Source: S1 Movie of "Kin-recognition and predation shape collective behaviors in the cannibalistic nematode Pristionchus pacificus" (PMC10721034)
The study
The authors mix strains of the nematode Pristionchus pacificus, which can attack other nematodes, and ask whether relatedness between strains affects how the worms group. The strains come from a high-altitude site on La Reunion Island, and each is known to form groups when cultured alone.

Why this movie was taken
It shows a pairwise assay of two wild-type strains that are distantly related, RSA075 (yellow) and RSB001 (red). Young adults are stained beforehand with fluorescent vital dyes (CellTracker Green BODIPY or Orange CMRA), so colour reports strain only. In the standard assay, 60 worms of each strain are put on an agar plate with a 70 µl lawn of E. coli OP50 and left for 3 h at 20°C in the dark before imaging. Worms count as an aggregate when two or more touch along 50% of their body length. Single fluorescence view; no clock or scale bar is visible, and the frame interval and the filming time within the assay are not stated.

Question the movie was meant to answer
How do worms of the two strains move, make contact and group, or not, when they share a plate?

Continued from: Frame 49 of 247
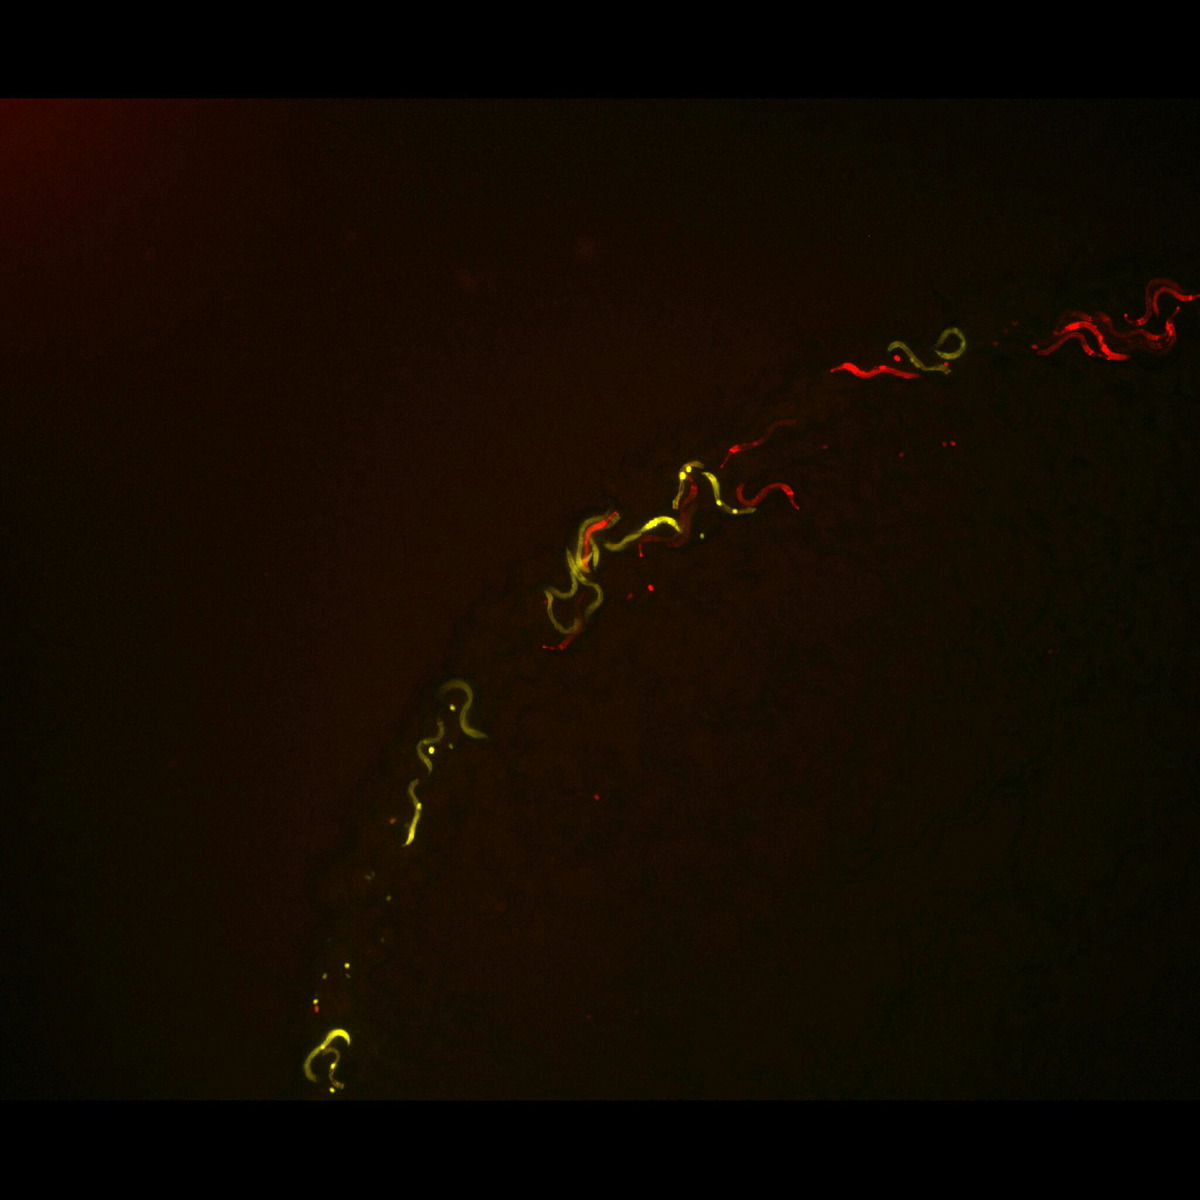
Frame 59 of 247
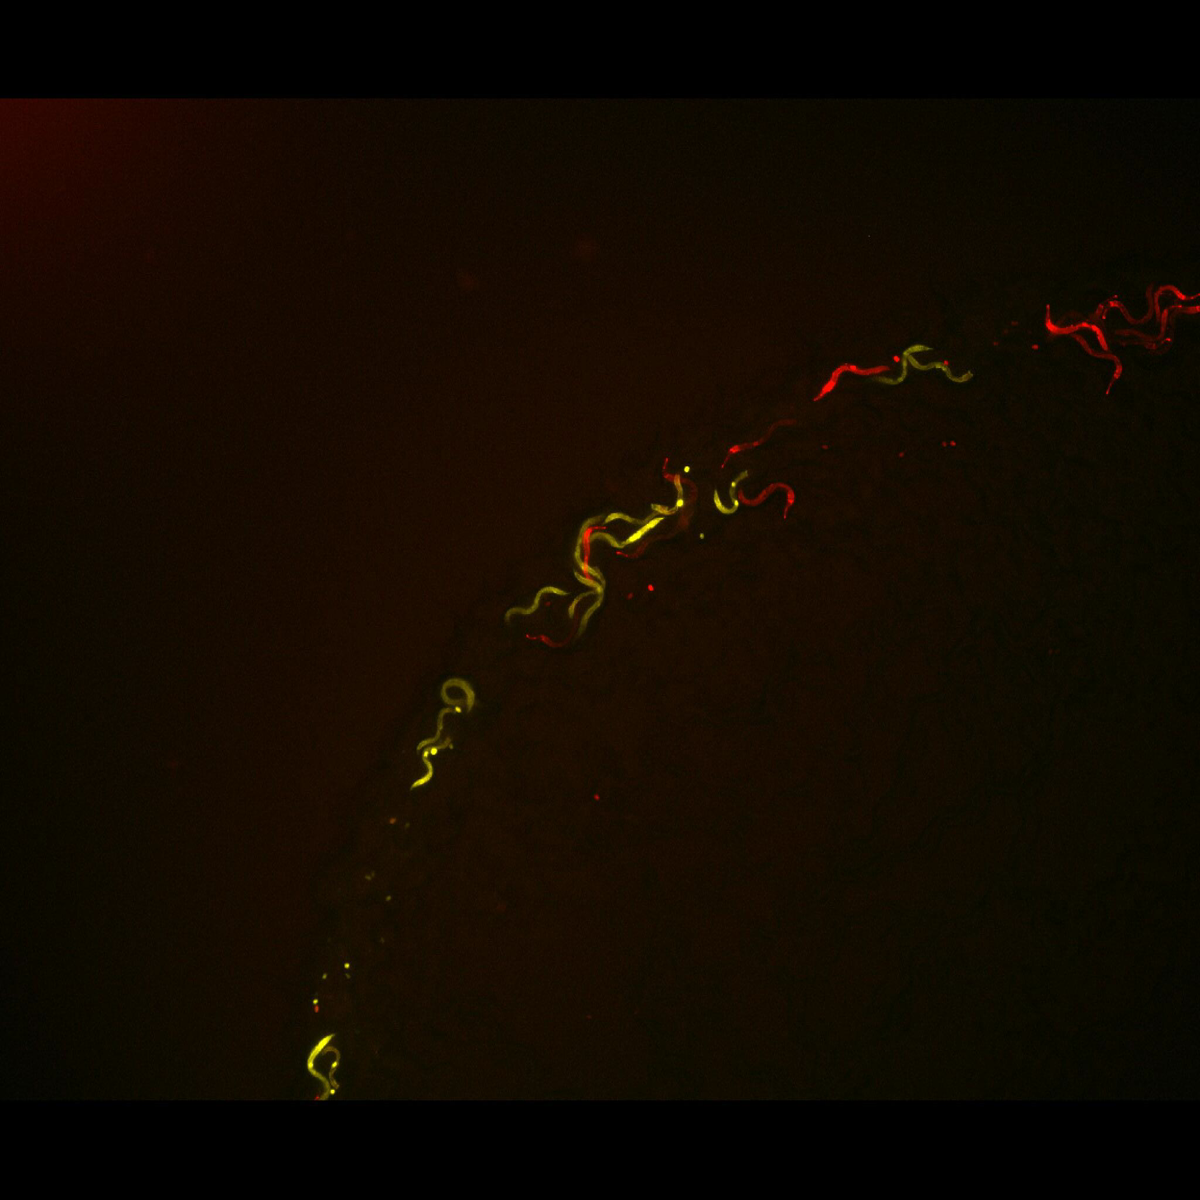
Short slides by RSA075 reconnect the mid-arc groups, so the mixed aggregate grows without long-range travel. One RSA075 that had been wrapped around the long-lived RSB001 stretches out until part of it lies beside the bridging RSA075. RSB001 remains within the group, so kin contact has been added without displacing the other strain. Farther along, an RSA075 breaks from the kin it was touching and curls up against an RSB001, which barely moves; this shows separation from kin beside a tolerated non-kin neighbour, though the contact is short.

The local sorting noted earlier weakens. In the RSB001 bundle, the recently parallel worms splay apart, while nearer mid-arc another RSB001 keeps end contact with the RSA075 pair as it shifts away. At the RSA075-rich end, the worm that had slid off comes back to overlap its kin, and a third coils with its end against them. Regrouping probably reflects confinement to food plus tolerance of touch, but a modest kin bias remains possible.

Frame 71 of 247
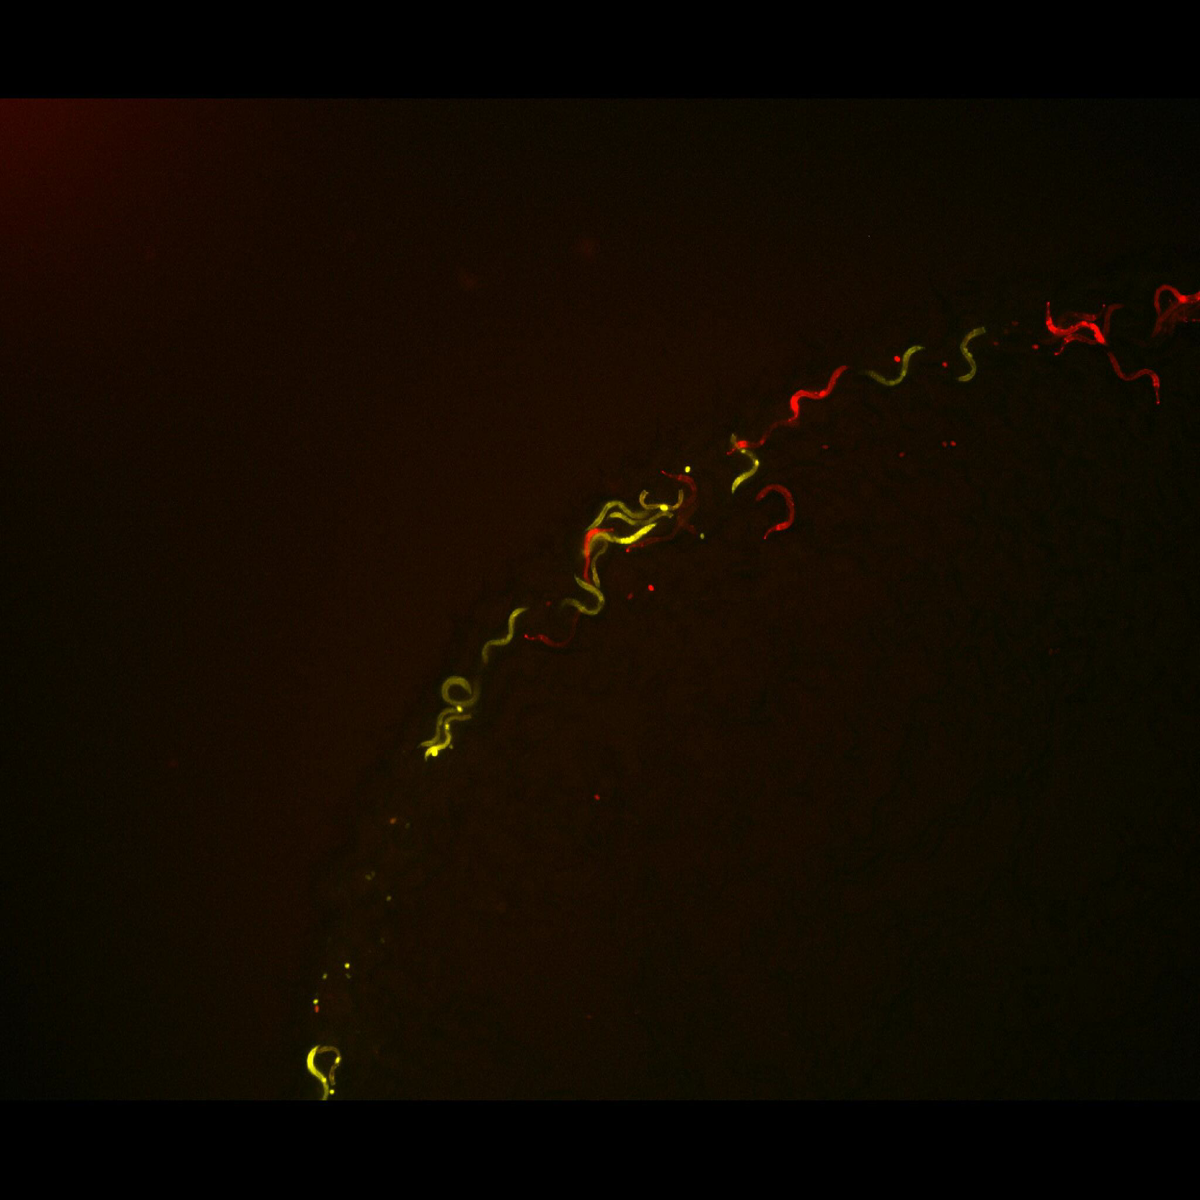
Both strains keep dwelling at the probable lawn edge, but contact between strains loosens mid-arc while several RSA075 draw closer to kin. The RSA075 flanking the long-lived RSB001 slides back late in the interval, leaving mainly contact around one end; the remaining RSA075 lie closely along one another. RSB001 barely moves, so nothing suggests a bite or flight response. Toward the RSA075-rich end, one worm slides back until it lies largely parallel to its kin, probably meeting the 50% criterion.

Contact with the other strain is still renewed. The RSA075 curled against RSB001 parts from it as both change posture, then meets another RSB001 with one end. That RSB001 is also reached by a brighter member of its own strain, which slides away from an RSA075. Yet the RSA075 pair beside them splits, and one RSB001 slides outward from its bundle. Kin bias is possible, but ordinary grazing reversals could still explain this turnover.

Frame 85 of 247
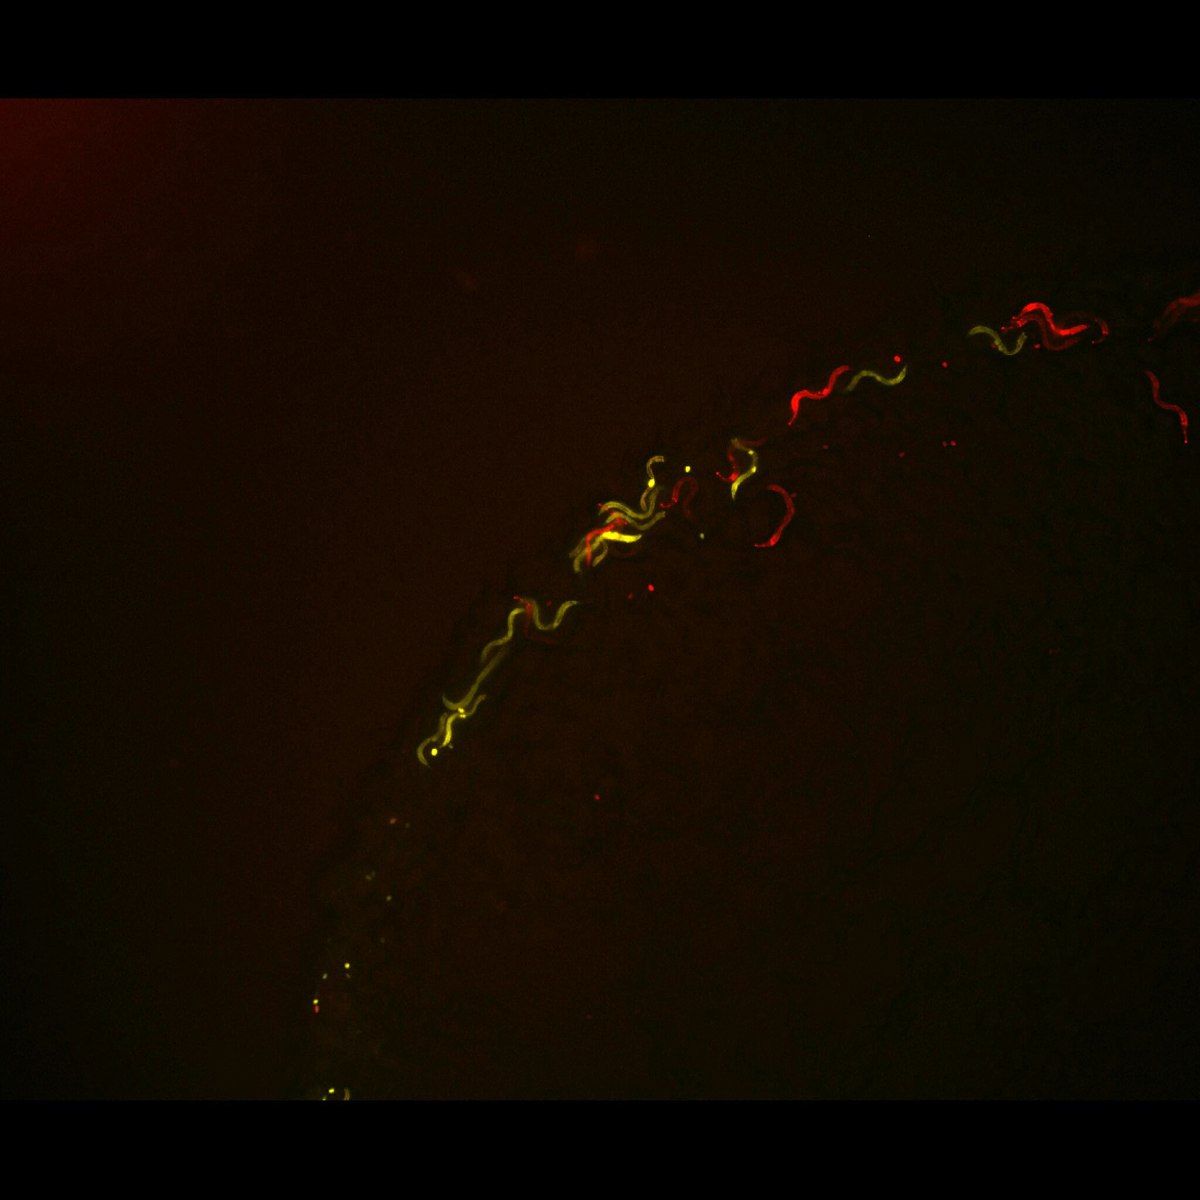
Contact between the strains recovers at several points along the probable lawn edge, so the loosening noted earlier was transient and kin sorting looks weaker. Near the RSB001 bundle, a lone RSA075 curls, reopens and slides toward it while RSB001 members shift the other way, until they touch late in the interval. Nearer mid-arc, a dim RSB001 slips away from a brighter member of its own strain and bends beside an RSA075. The mid-arc RSA075 also gather again around the long-lived RSB001, which stays in place, although another RSB001 draws back from the group's far side.

Kin contact changes alongside this: a coiled RSA075 opens early and bridges to a worm of its own strain, which another RSA075 and a dim RSB001 then join, while one RSB001 moves farther from its bundle. With no sudden recoil visible, tolerance during local grazing remains the simplest explanation, though brief bites would probably be unresolved here.

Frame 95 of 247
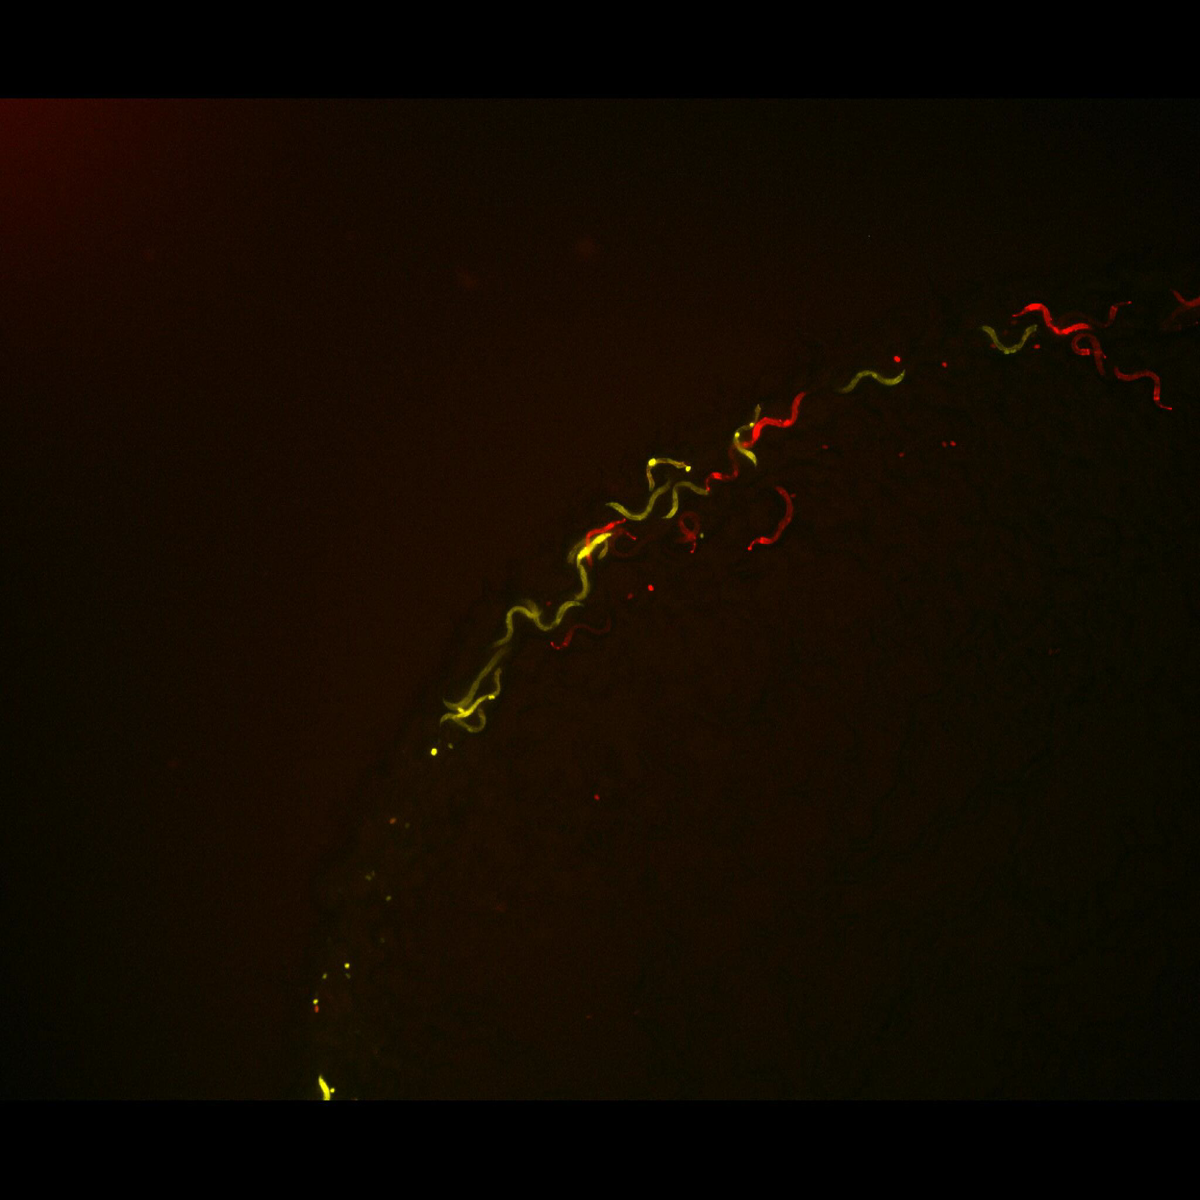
The worms are redistributing contacts along the probable lawn edge, so the mixed mid-arc group opens into a longer, looser chain. The RSA075 on one side of the long-lived RSB001 slide toward the RSB001-rich end, where one meets a dim RSB001 end to end; on the other side an RSA075 stretches out to link with its kin. A bright RSA075 still lies along the long-lived RSB001, so that mixed contact survives the turnover.

Strain does not predict who parts. A bright RSB001 leaves its end contact with a lone RSA075 and slides onto a pair containing both strains. Farther along, a dim RSB001 slips from under two linked RSA075 toward the lawn interior, yet stops close by, unlike a flight response. At the RSA075-rich end, one worm draws into its cluster, while RSB001 bundle members and an outlying RSB001 approach each other as the neighbouring RSA075 is reduced to near-end contact. Kin grouping and mixing thus run in parallel, consistent with tolerance during grazing.

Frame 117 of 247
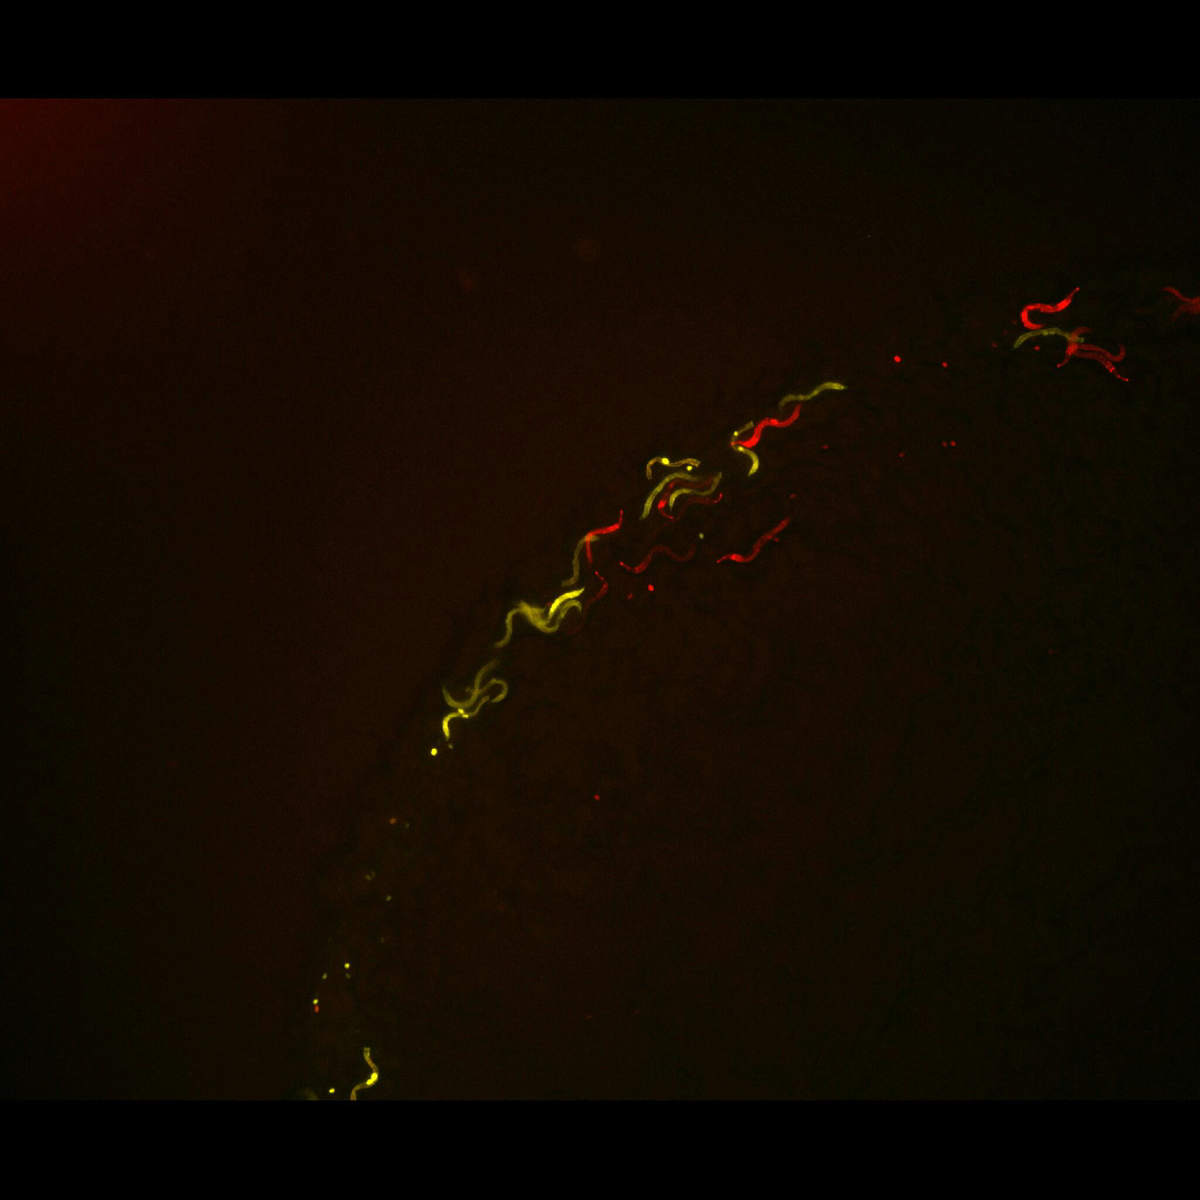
The two strains exchange partners again: RSA075 leaves one mixed contact as RSB001 enters another, so neither strain alone is driving the mixing. The bright RSA075 gradually slides off the long-lived RSB001 and settles against kin, while that RSB001 straightens but stays in contact with a dimmer RSA075. Farther along, a dim RSB001 leaves its link to the mixed pair and works in beside two RSA075, ending largely alongside one and probably meeting the 50% criterion. A lone RSA075 also slides up to the bright RSB001 of that pair, making end contact.

At the RSB001-rich end, an RSA075 enters the bundle and briefly lies along a bright RSB001, which then curls away. The RSA075 stays in touch with dimmer RSB001 there, as the outlying RSB001 draws in. The curl could be avoidance of a non-kin neighbour, but the slow, short withdrawal also fits ordinary reorientation. Tolerance with rapid turnover remains the best reading; lasting kin choice is still not evident.

